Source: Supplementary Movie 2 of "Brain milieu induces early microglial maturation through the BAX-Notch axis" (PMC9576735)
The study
The authors use live imaging, mutants and transgenic lines to ask how the embryonic brain environment affects the development of microglia, the resident macrophages of the brain, which derive from myeloid cells that enter the brain from outside.

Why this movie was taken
It is part of the basic description of these cells in the midbrain of living, anaesthetised zebrafish embryos of the double transgenic line Tg(coro1a:DsRed; apoeb:GFP); no mutation or drug treatment is stated. coro1a:DsRed (red) labels myeloid cells; apoeb:GFP (green) is a reporter for apoeb, a gene used as a microglia marker. Three panels side by side show the same field: red channel, green channel, merge. Confocal imaging starts at 55 hours post-fertilization and lasts 425 min, one frame every 5 min; the printed clock reads hours:minutes, 00:00 to 07:05. Scale bar 10 µm. Arrowheads, if they appear, were added by the authors.

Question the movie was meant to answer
How do the shape, behaviour and reporter signals of a coro1a:DsRed-labelled cell in the midbrain compare over these hours?

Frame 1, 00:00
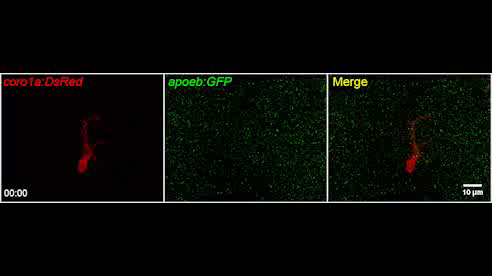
A single myeloid cell lies in the embryonic midbrain at 55 hours post-fertilization. It is probably a macrophage precursor that has recently entered the brain, although coro1a:DsRed alone cannot settle this because neutrophils also express coro1a, which encodes an actin-binding protein of leukocytes. From other work in zebrafish, primitive macrophages born outside the brain colonise the midbrain from about this age, drawn partly by dying neurons and by Il34 signalling through Csf1r. There they engulf neuronal corpses and gradually replace a macrophage programme with a microglial one that includes apoeb. The two reporters therefore ask separate questions: DsRed reports myeloid identity and outlines the cell, while GFP reports whether the apoeb regulatory sequence is active.

At the start, the cell is strongly polarised. Its compact, DsRed-rich body, only several micrometres across, sends a long process to one side, giving a total length of roughly 30 µm, with finer branches along the process and at its tip. Such a shape suits a cell probing or moving through tightly packed neural tissue, but one frame cannot show movement. The GFP channel holds only scattered noise with no cell outline, so apoeb is off or its reporter is still below detection. The movie can now follow whether shape, behaviour and apoeb activity change together.

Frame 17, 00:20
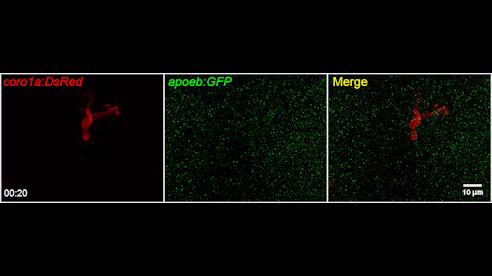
The cell is migrating through the midbrain tissue, with its process leading and its body following. The body barely advances up to 00:10, while the leading process stays extended and its side branches change. By 00:15 the body has stretched along the line of that process and trails a thin tail. By 00:20 the tail has been pulled in and the body sits about 20 µm ahead of its start, mostly gained in the last ten minutes. The change of shape argues against simple tissue drift.

Actin-driven protrusion probably finds and holds a path, then actomyosin contraction squeezes the body and nucleus forward between neural cells. A side branch with a forked tip now reaches in a new direction, perhaps testing another route. At about 1 µm/min on average, this pace fits a macrophage better than a typical fast neutrophil, though it is not proof.

The apoeb reporter still shows no cell outline, so this motility precedes detectable apoeb:GFP.

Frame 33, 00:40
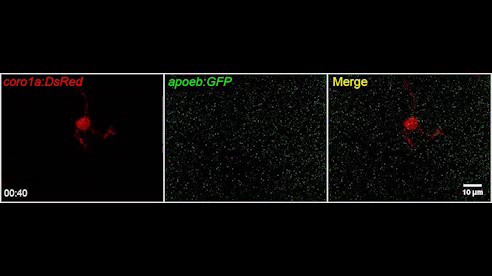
The cell has stopped travelling and is now sampling its surroundings: its body stays within a few micrometres of its 00:20 position while its processes are rebuilt every few minutes. The forked side branch shortens by 00:25 and is gone by 00:30 without the body following it, which supports the idea that it was exploratory. By 00:30 the cell has extended a new process of more than 10 µm from its former rear. By 00:35 this process is thick and the opposite one has thinned, but the body does not reverse direction.

By 00:40 the body has rounded up and bears three thin processes, one a new branch with an expanded tip. Probably, competing sites of Rac-driven actin assembly have replaced a single dominant front, so no direction wins. Rounding could also precede division, but the retained processes and this single time point do not establish that.

apoeb:GFP still shows no cell outline, so this branched, scanning behaviour does not require detectable reporter expression.

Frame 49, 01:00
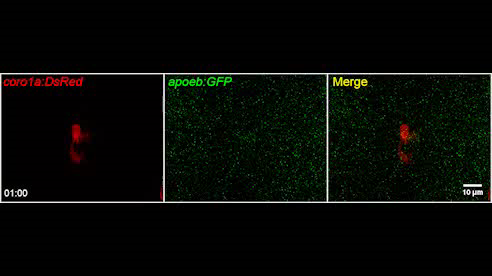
The cell ends its multidirectional sampling and shifts toward one side. The round body of 00:40 becomes irregular by 00:45 and spindle-shaped by 00:50, still as a single body, so there is no sign that rounding led to division. At 00:50 it holds two slender processes, one bulb-tipped and one straight and over 10 µm long, opposite a thicker, beaded one. By 00:55 both slender processes are gone, the opposite one has lengthened and branched, and the body has already started toward it. By 01:00 the body lies about 7 µm from its 00:50 position as the distal end swells.

Retraction on one side together with advance on the other fits a competition that one protrusion wins: it probably keeps its actin assembly and adhesion while contractility withdraws the rest and pushes cytoplasm forward. What guided the choice is not visible, nor is whether it will last.

apoeb:GFP still gives no cell outline. The speckle change is field-wide, and a faint patch beside the cell at 01:00 is too close to noise to count as activation.

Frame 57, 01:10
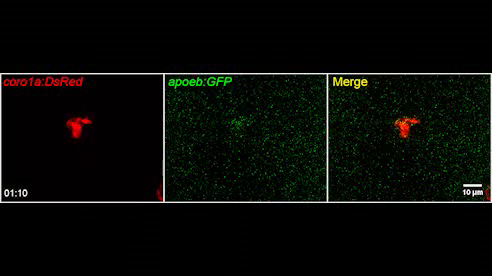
The cell abandons the path it was taking at 01:00 and re-polarises the other way. By 01:05 it has lost the process of more than 10 µm with its swollen end. The body, instead of following, has drawn back a few micrometres, thickened and put out a short, bent process from the opposite end. By 01:10 that end carries two diverging branches, one reaching several micrometres to the side, while the body stays almost in place. Probably the old front lost its adhesion or actin assembly and contractility pulled its cytoplasm back, freeing material for a new front. The brighter DsRed fits this gathering, or a shift into focus, better than new synthesis within five minutes.

An apoeb:GFP cluster overlies the newly branched end at 01:05 and 01:10. Its excess over the surrounding tissue is two to three times that at 01:00, while DsRed brightens only about 1.6-fold. With the patch at 01:00, its recurrence on the cell makes weak reporter activity plausible, but bleed-through, autofluorescent cargo or a shallower position remains possible.

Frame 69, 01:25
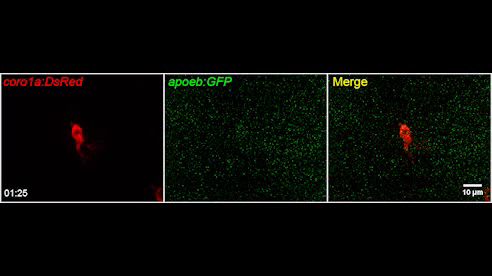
The cell flips its polarity again and has probably engulfed something. Both branches of 01:10 are gone by 01:15, leaving a rounded body with a dim, rimmed area where they had stood. By 01:20 this area is a DsRed-poor hole, about 2–3 µm across at 01:25, that stays with the body. The branches may have closed around a dying neuron or fragment to form a phagosome, the usual work of these cells in the midbrain. The cargo itself is unlabelled, however, so a fluid-filled vacuole or the nucleus remains possible.

From 01:15 a bud at the opposite end grows into a tapering process with faint branches, reaching roughly 10 µm by 01:25, while the body shifts only a few micrometres toward it. Internalisation, if real, therefore does not halt probing.

The GFP signal is strongest at 01:15 over the end of the cell with less DsRed, which argues against bleed-through. At 01:15–01:20 it is brighter around the hole than inside it, so GFP-bearing cargo fits poorly, although the signal is noisy. By 01:25 it has fallen to less than half, yet remains about three times its average in the first hour. Stable reporter protein should not vanish so fast; a change in depth, with DsRed dimming a little too, is a likelier cause than loss of apoeb activity.

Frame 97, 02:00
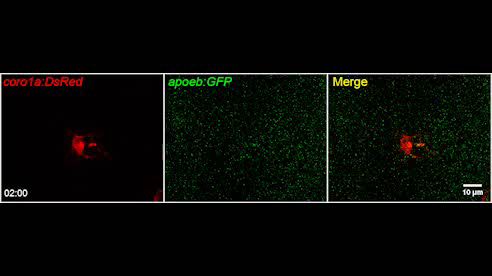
The cell stays in one place and surveys with several processes at once, its body creeping only about 5 µm in 35 minutes. By 01:30 its existing process has grown a swollen tip and a side branch. By 01:35 the swollen one has gone and a process of more than 10 µm extends sideways. At 01:40 the cell reaches from both ends, with long branches arching toward the same flank. The lower one then withdraws and the upper one straightens by 01:50. By 02:00 short processes flank a DsRed-poor space with a bright fragment between them; an out-of-plane process or an opening phagocytic cup could explain this.

The DsRed-poor hole is still clear at 01:45, about 2 µm across and not measurably smaller than at 01:30, and is indistinct by 01:50. Such abrupt loss without visible shrinkage could mean an emptied vacuole or phagosome, but rotation or a focus change explains it equally well.

apoeb:GFP shows no outline by eye, but averaged over the cell it stays two to three times above its first-hour excess through 01:55. At 02:00 the fragment between the processes carries more GFP than the DsRed-brighter body. Bleed-through should favour the body, so weak local signal is plausible.

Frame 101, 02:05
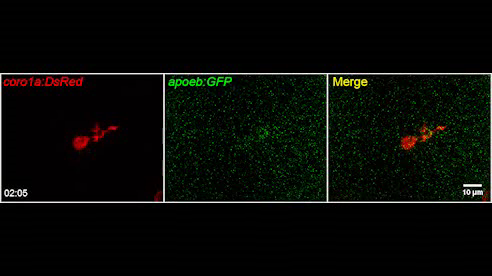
The cell has gathered its body and sent out one dominant branched process in place of the short arms of 02:00. Within five minutes those arms and the space between them have gone, while the body stays almost in place, now rounded, about 8 µm across and without a DsRed-poor hole. The 02:00 arrangement therefore did not visibly close into a phagosome in the body, so a passing set of probes now seems likelier than a cup. The new process reaches nearly 20 µm, with a side branch and kinked segments midway and a swollen tip. Actin assembly has probably concentrated on one side, but earlier reversals warn against calling this commitment to migrate.

A faint GFP cluster about 5 µm wide overlies the branched middle of the process, not the brighter DsRed body. Bleed-through should follow the body, and reporter made by this cell should fill it too. An autofluorescent or GFP-bearing target being contacted or wrapped by the branches fits better, though a single noisy frame cannot establish this.

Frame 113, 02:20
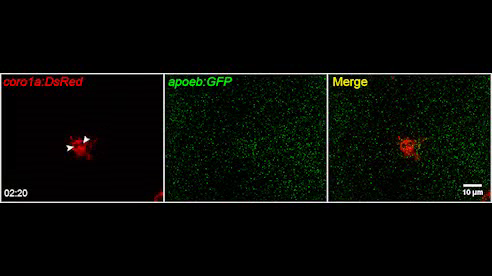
The cell now appears to be engulfing with its process and bringing the cargo back to its body. By 02:10 the far end has spread into branches curving around a DsRed-poor space about 5 µm wide, at the authors' arrowhead, while a thick stalk joins it to the body. By 02:15 those branches have become one dim, rounded pocket on a shortened stalk. By 02:20 the process is gone and the body, shifted only a few micrometres, holds two DsRed-poor compartments, also marked.

This sequence fits a phagocytic cup closing at the process tip, probably around a dying neuron or fragment. In slightly older zebrafish microglia, phagosomes form at the tips of branches averaging 20 µm, which contain both actin and microtubules, and are then carried to the body (PMC9674339). The cargo is unlabelled, so its identity, and whether both compartments came from this pocket, remain unproven. Short processes regrow around the body, so probing continues.

The 02:05 process thus looks like a phagocytic arm rather than a migratory front. apoeb:GFP is again stronger over the arm than over the DsRed-brighter body at 02:10. By 02:20 only a weak, diffuse excess lies over the cell, so probable engulfment is not accompanied by clear reporter expression.

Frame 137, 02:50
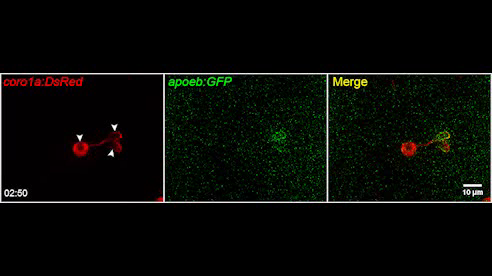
The cell returns to sampling after its probable meal, then reaches out with a second arm that seems to be taking hold of two targets at once. Between 02:25 and 02:40 the body stays put while thin processes, some over 10 µm long, form and vanish in several directions. By 02:45 a slender process extends sideways. By 02:50 it is a roughly 20 µm stalk whose forked tip curves around two DsRed-poor spaces, both marked by the authors. These are probably open phagocytic cups, but closure is not yet visible.

The body has rounded up around a single DsRed-poor compartment instead of the two at 02:20. Phagosomes fuse in other zebrafish microglia, so fusion is possible, as are shrinkage or a focus change.

A clear GFP cluster now follows mainly one cup, while the DsRed-brighter body shows none. As at 02:05, this fits contacted GFP-bearing or autofluorescent material better than bleed-through or apoeb activation throughout the cell, though uneven depth could hide reporter in the body.

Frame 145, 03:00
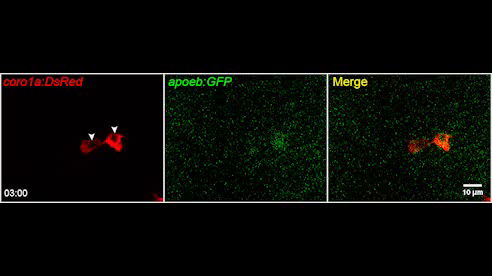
The cell is now moving its contents to the targets instead of hauling them back, as it probably did at 02:20. By 02:55 the stalk is shorter and thicker, the body has shifted a few micrometres toward the tip, and the tip has filled with DsRed and pushed out a short projection beyond the cups. By 03:00 the tip, almost unmoved, is the brighter lobe, while the old body is dim, irregular and linked to it by a short bridge. Probably the tip's adhesions hold while contractility drives cytoplasm through the stalk, although a focus change could exaggerate the shift. Two lobes could also suggest division, but without a nuclear marker or separation this is unsupported.

The authors mark one DsRed-poor compartment in the tip, now enclosed by a thick rim, which fits cup closure, and one in the rear lobe beside the bridge. The latter is probably the compartment the body already held, now travelling forward. The second cup is no longer distinct: engulfed, merged or released.

GFP stays concentrated in the tip and hardly changes there while DsRed rises, and the rear lobe carries far less. This further weakens bleed-through. The whole gain since 02:45 came within minutes and at the tip, too fast and too local for new apoeb expression alone; contacted material, or a tip lying closer to the objective, fits better.

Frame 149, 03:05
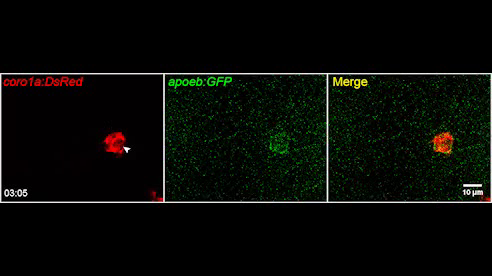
The cell completes its transfer to the targets: the lobe left behind at 03:00 has gone, its bridge with it, and one rounded body about 11 µm across sits where the tip was anchored. The rear has therefore probably been pulled in by actomyosin contraction, across a gap of roughly 15 µm in five minutes, and the merging of two lobes into one argues against division. The marked DsRed-poor compartment, several micrometres wide, now lies inside the body near its edge. This fits engulfed cargo, although the second target's fate is unclear and the nucleus could account for some of the dim area.

For the first time, the GFP signal matches the whole cell, roughly as a ring with a dimmer middle. DsRed bleed-through cannot explain it: the body of 02:55 had about three-quarters as much DsRed but little GFP. The cell's total GFP has grown only about 1.4-fold since 03:00, so most of it was already in the tip and has now been joined by the rest of the cell. Weak apoeb reporter activity in the cell is therefore plausible, but the signal must persist outside the compartment to exclude GFP-bearing material.

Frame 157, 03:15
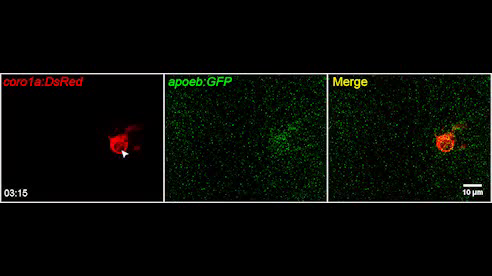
The cell is holding its probable meal in one large compartment while it resumes probing. By 03:10 the marked DsRed-poor space is a smooth sphere about 5–6 µm across with a thin, continuous rim of cytoplasm, and it keeps that size and its place at one pole through 03:15. This fits a sealed phagosome, with no shrinkage yet to suggest digestion. The nucleus remains an alternative, because the cargo is unlabelled.

The body stays nearly in place. At 03:10 it bears several short processes, one with a bright tip. By 03:15 most have withdrawn and the body is more compact, but a dim process of roughly 10 µm extends away from the compartment, probably partly out of focus. Engulfment therefore does not stop new actin-driven protrusion.

The GFP ring of 03:05 is less distinct, but GFP stays over the whole cell at about 70% of its 03:05 level, six to seven times the average excess of the first hour. At 03:15 the dim process carries as much GFP as the body despite half the DsRed. That argues against bleed-through and supports apoeb reporter activity, still dim beside the background speckle.

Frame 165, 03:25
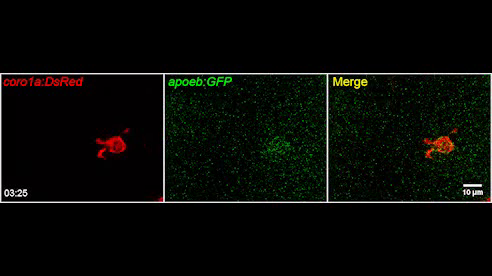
The cell continues to probe while handling what may be a second item of cargo. At 03:20 a new DsRed-poor compartment, about 4 µm wide and thinly rimmed, bulges from the flank away from a branched process of roughly 9 µm; the authors mark both it and the older compartment. By 03:25 the branched process has gone, two shorter ones bracket a gap at the opposite flank, and a slender one persists elsewhere, while the body shifts only about 2 µm. Actin assembly has probably moved to the other side again.

Only one dim area, roughly 6 µm across, is now clear inside the body. The two compartments may have fused, as phagosomes do with a single compartment, the gastrosome, in other zebrafish microglia (PMC13250125). The new one could also have reopened between the processes or left focus.

The apoeb:GFP signal stays over the body, and at 03:20 it is as strong in the branched process as in the DsRed-brighter body. Earlier, a bright DsRed body lacked GFP, so this persistence favours reporter activity over bleed-through, though cargo may contribute.

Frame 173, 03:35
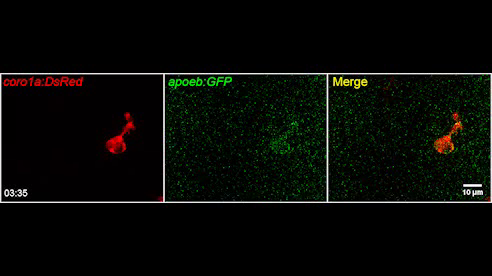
The cell has shifted its protrusive activity to the opposite flank and reinforced one process there without moving its body. By 03:30 the two processes that bracketed the 03:25 gap have withdrawn into a rounder body. The slender process on the other side survives, and a second of about 9 µm appears beside it. By 03:35 the newcomer has gone, while the survivor is thicker, branched midway and about 6 µm longer, ending in a swollen tip. Cytoplasm and actin assembly have probably been redirected into it, though whether this is another phagocytic arm is unclear.

A DsRed-poor compartment about 4–5 µm wide remains within the body. The 03:25 gap left no obvious additional compartment, so those processes probably closed around nothing, unless fusion or focus hides it.

Faint apoeb:GFP now follows both body and extending process. At 03:30 it marks the DsRed-dim process more than its brighter neighbour, which argues against bleed-through and strengthens weak reporter activity, although contacted material could explain the brighter spot at the branch.

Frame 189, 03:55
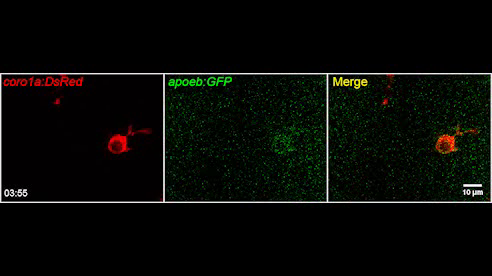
The cell returns to sampling in place, and the process reinforced at 03:35 proves to be a temporary probe. By 03:40 that process has shortened to about half, and a short branched one has appeared on the opposite flank. By 03:45 the latter has gone and a straight process of about 11 µm extends from a third site, only to shrink to a stub by 03:50. The original site meanwhile regrows its process, which by 03:55 carries a long sideways branch. The body barely moves, so actin assembly probably keeps switching among sites, with one protrusive site lasting longer than the others. Another DsRed-labelled process, probably of a neighbouring myeloid cell, reaches into the field at 03:40–03:55 without touching this cell.

The DsRed-poor compartment looks wider, about 6 µm against 4–5 µm, and sits at the other side of the body by 03:55. Phagosome fusion or swelling could explain this, as could rotation or focus; no new uptake is visible.

apoeb:GFP stays over the body at a steady level, about seven times the average excess of the first hour, reaches the processes at 03:45, and again forms a ring with a dim centre at 03:55. The dim centre matches the DsRed-poor compartment, so the signal lies in the cytoplasm or at the membrane rather than in the cargo. This further supports reporter activity in the cell.

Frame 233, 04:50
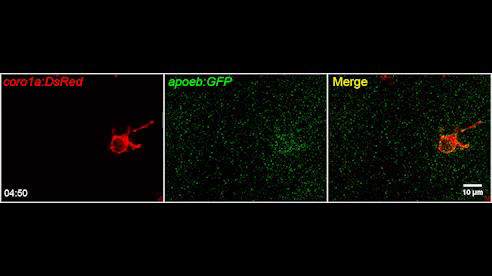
The cell stays put and keeps surveying, its body moving only about 1–2 µm in 55 minutes while processes turn over around it. The sideways branch of 03:55 is gone by 04:00, and by 04:10 two processes extend from the same flank. At 04:20 a curved process reaches about 9 µm from the opposite side; it shortens to a stub and is gone by 04:50. The original corner keeps a process base throughout, and a beaded arm of about 15 µm lies on that side by 04:50, beside a shorter, kinked one. Adhesion or a local actin-regulating signal probably stabilises this site while others come and go.

The DsRed-poor compartment remains single, round and about 6–7 µm wide. With no shrinkage or new uptake visible, the nucleus deserves more weight than I gave it, although a slowly digested phagosome remains possible.

Faint apoeb:GFP persists over the body without a clear rise, consistent with weak, not increasing, reporter activity.

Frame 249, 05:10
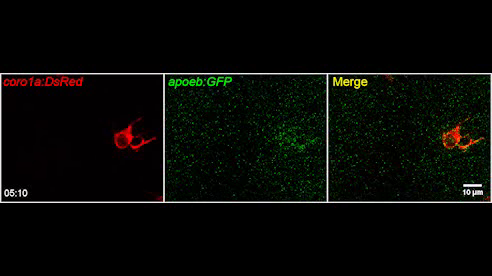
The cell switches from surveying to what is probably a new attempt at engulfment. The kinked process first shortens to a stub by 04:55, then regrows as a thin arc by 05:05. By 05:10 it is a thicker arm that curves almost completely around a DsRed-poor space about 5 µm wide beside the body and reaches several micrometres beyond it. The 15 µm beaded arm persists to 05:00, but by 05:05 a thinner one of about 9 µm stands at the same corner and remains at 05:10. Actin assembly has probably shifted to the curved arm, which resembles a phagocytic cup; crossing branches could look the same, and closure is not visible.

The body creeps about 3 µm and keeps its older dim compartment, roughly 6 µm wide, so the new space is separate.

apoeb:GFP traces the body's rim and processes at 05:00, then the DsRed-dim arc at 05:05 and the regrown arm at 05:10. This strengthens cell-made, weak reporter signal over bleed-through, although contacted material may contribute.

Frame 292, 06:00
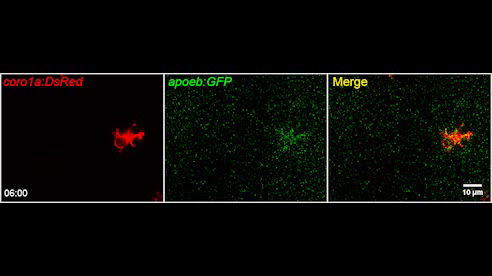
The cell keeps surveying in place and briefly forms a second ring-shaped, probably phagocytic structure. By 05:15 the cup-like arm of 05:10 has shortened and its loop is open. A smaller loop is outlined there at 05:25, but by 05:35 only a short hooked stub remains and no second compartment has appeared in the body, so that arm probably captured nothing.

At 05:50 a thin, closed DsRed rim encircles a dark space about 4 µm wide at another side of the body, next to the older compartment. By 05:55 the ring is open and C-shaped, and by 06:00 only a short spur remains. This fits a phagocytic cup that opened again; other zebrafish microglia abort about 40% of their cups (PMC9674339). A process looping out of the focal plane could look the same.

Other processes turn over around the nearly stationary body. A bulb-tipped one thins by 05:25 and is gone by 05:35; one of roughly 7 µm appears at 05:30 and again at 05:45; by 06:00 a formerly thin process has a broad tip. The single compartment, about 6 µm wide, persists without visible digestion, leaving the nucleus plausible.

apoeb:GFP follows the branched process at 05:35, the ring at 05:50 and the body with its arms at 06:00. It is about a fifth brighter at 05:35–06:00 than at 05:10–05:30 while DsRed hardly changes, so reporter signal is probably rising slowly.

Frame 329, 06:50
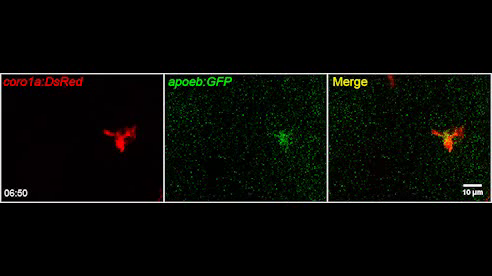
The cell stays in place, holding two long-lived arms before it condenses around a disappearing compartment. The broad-tipped process of 06:00 has withdrawn by 06:10, while arms on opposite sides of the same flank extend and then persist through 06:50, bending and changing tips. A third, thin probe is visible through 06:35 and gone by 06:40. Adhesion probably stabilises the two main arms while actin assembly elsewhere remains transient.

The DsRed-poor compartment, still about 5 µm wide at 06:25, is roughly 3–4 µm at 06:35, poorly defined at 06:40 and absent from the narrow, DsRed-filled body by 06:50. A phagosome or vacuole that shrank or emptied would fit. The body also shifts about 2 µm and brightens in DsRed between 06:35 and 06:40, however, so rotation or a depth change could equally hide a nucleus. At 06:45 a separate rimmed gap of about 3 µm opens at the base of one arm and is indistinct by 06:50; branches or a short-lived cup could form it.

apoeb:GFP forms a ring around the dim centre at 06:40, then a compact body signal at 06:50. Its excess is about 1.5 times that at 06:30–06:35, while DsRed rises about 1.2-fold. This strengthens the case for reporter activity in the cell, but condensation could brighten it without new expression.

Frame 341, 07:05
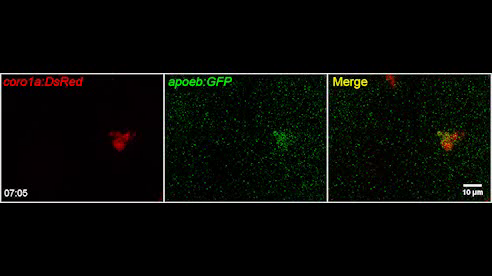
The cell ends the movie in place, pulling in both long-lived arms and then starting to probe again. By 06:55 the arm of roughly 8 µm has become a stub and its partner has shortened, while the body has grown broader and rounder. Contractility has probably drawn their cytoplasm back. Short processes regrow at the same two corners by 07:00 and 07:05, so these sites seem to keep some adhesion or polarity cue. No distinct large DsRed-poor compartment returns, which modestly favours an emptied phagosome or vacuole over a nucleus.

At 07:05 DsRed dims sharply, more likely because the cell shifted in depth than because it lost protein, yet apoeb:GFP remains over the body and one short arm. DsRed is now as dim as in the first hour, when GFP was barely above background, but GFP excess is about ten times higher. Bleed-through therefore cannot explain it, and reporter activity in the cell is the best reading.

Over seven hours, a long, thin migrating cell without detectable GFP has become a rounded, largely stationary, probing cell with GFP throughout. That fits early microglial differentiation, but one cell cannot show whether settling or probable engulfment triggered it.

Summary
Microglial precursors are motile phagocytes: other work shows that macrophages enter the zebrafish midbrain, clear dying neurons and take on a microglial programme that includes apoeb. Here one myeloid cell starts polarised at 00:00, its body behind a long branched process. It advances about 20 µm by 00:20, then its processes repeatedly form, compete and withdraw, probably through shifting actin assembly and contractility.

From 02:05 to 02:20 the cell sends out an arm, curves its tip around a DsRed-poor space and retracts, probably engulfing cargo. A second arm reaches out at 02:45–02:50; by 03:00 the cell has two bridged lobes, and by 03:05 one rounded body sits at the former tip, so the body has followed the arm. Thereafter it stays within a few micrometres and its processes turn over. One DsRed-poor compartment persists until about 06:35 and is lost from view by 06:50. Cup-like rings at 05:10 and 05:50 open again without visible capture. apoeb:GFP is near background in the first hour, local or weak from 01:05 to 03:00, and present over the whole cell from 03:05 to the end.

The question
The movie answers this for one cell. An elongated, branched, migrating cell (00:00–00:20) becomes a rounded, amoeboid-like one that stays put and keeps probing (03:05–07:05), with probable phagocytosis between (02:05–03:05). The same contrast appears in the study's companion movie, where labelled cells are long and roaming at 2 days but amoeboid and local at 3 days. DsRed marks the cell throughout, so its myeloid label is retained. apoeb:GFP rises while DsRed changes little: compared with its average excess over the surroundings at 00:00–00:55, it is about five times higher at 01:05–01:20, three times at 01:25–02:45, seven times at 03:05–03:55 and ten times at 06:40–07:05. At equal DsRed, the last frame has about ten times the GFP of the first hour, which excludes bleed-through. From 03:55 GFP is weaker in the DsRed-poor compartment than around it and also fills the arms, so it lies in the cell rather than in cargo. This supports reporter activation during early microglial differentiation. Its exact onset stays uncertain, because early signal is patchy and depth varies.

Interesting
First, the cell may handle targets in two ways: retrieving cargo along an arm (02:05–02:20) or moving its body to the arm's tip (02:45–03:05). The first matches branch-mediated engulfment in slightly older zebrafish microglia, where migration of the centrosome into a branch predicts success (PMC9674339). The second might be how an amoeboid cell relocates. I am moderately sure of the shape changes, less of the cargo. Labelled dying neurons and a centrosome marker would test this.

Second, GFP fills the cell only after probable engulfment, while the body had largely stopped travelling by about 00:25, apart from the 02:55–03:05 move. That order fits cargo promoting apoeb more than settling doing so, but reporter maturation or coincidence could give the same order. The jump at 02:50–03:05 starts at the arm's tip and takes minutes, too fast for transcription alone; depth or contacted material probably contributes. My confidence is low. Blocking neuronal death or uptake, then timing onset in many cells alongside apoeb transcripts, would separate these.

Third, one DsRed-poor compartment lasts from about 03:05 to 06:35, then leaves view. It could be a slowly digested phagosome, a gastrosome-like vacuole with which phagosomes fuse in other zebrafish microglia (PMC13250125), or the nucleus. Its steady 5–6 µm size leaves the nucleus a serious option; nuclear, phagosomal-membrane and acidification markers would decide.

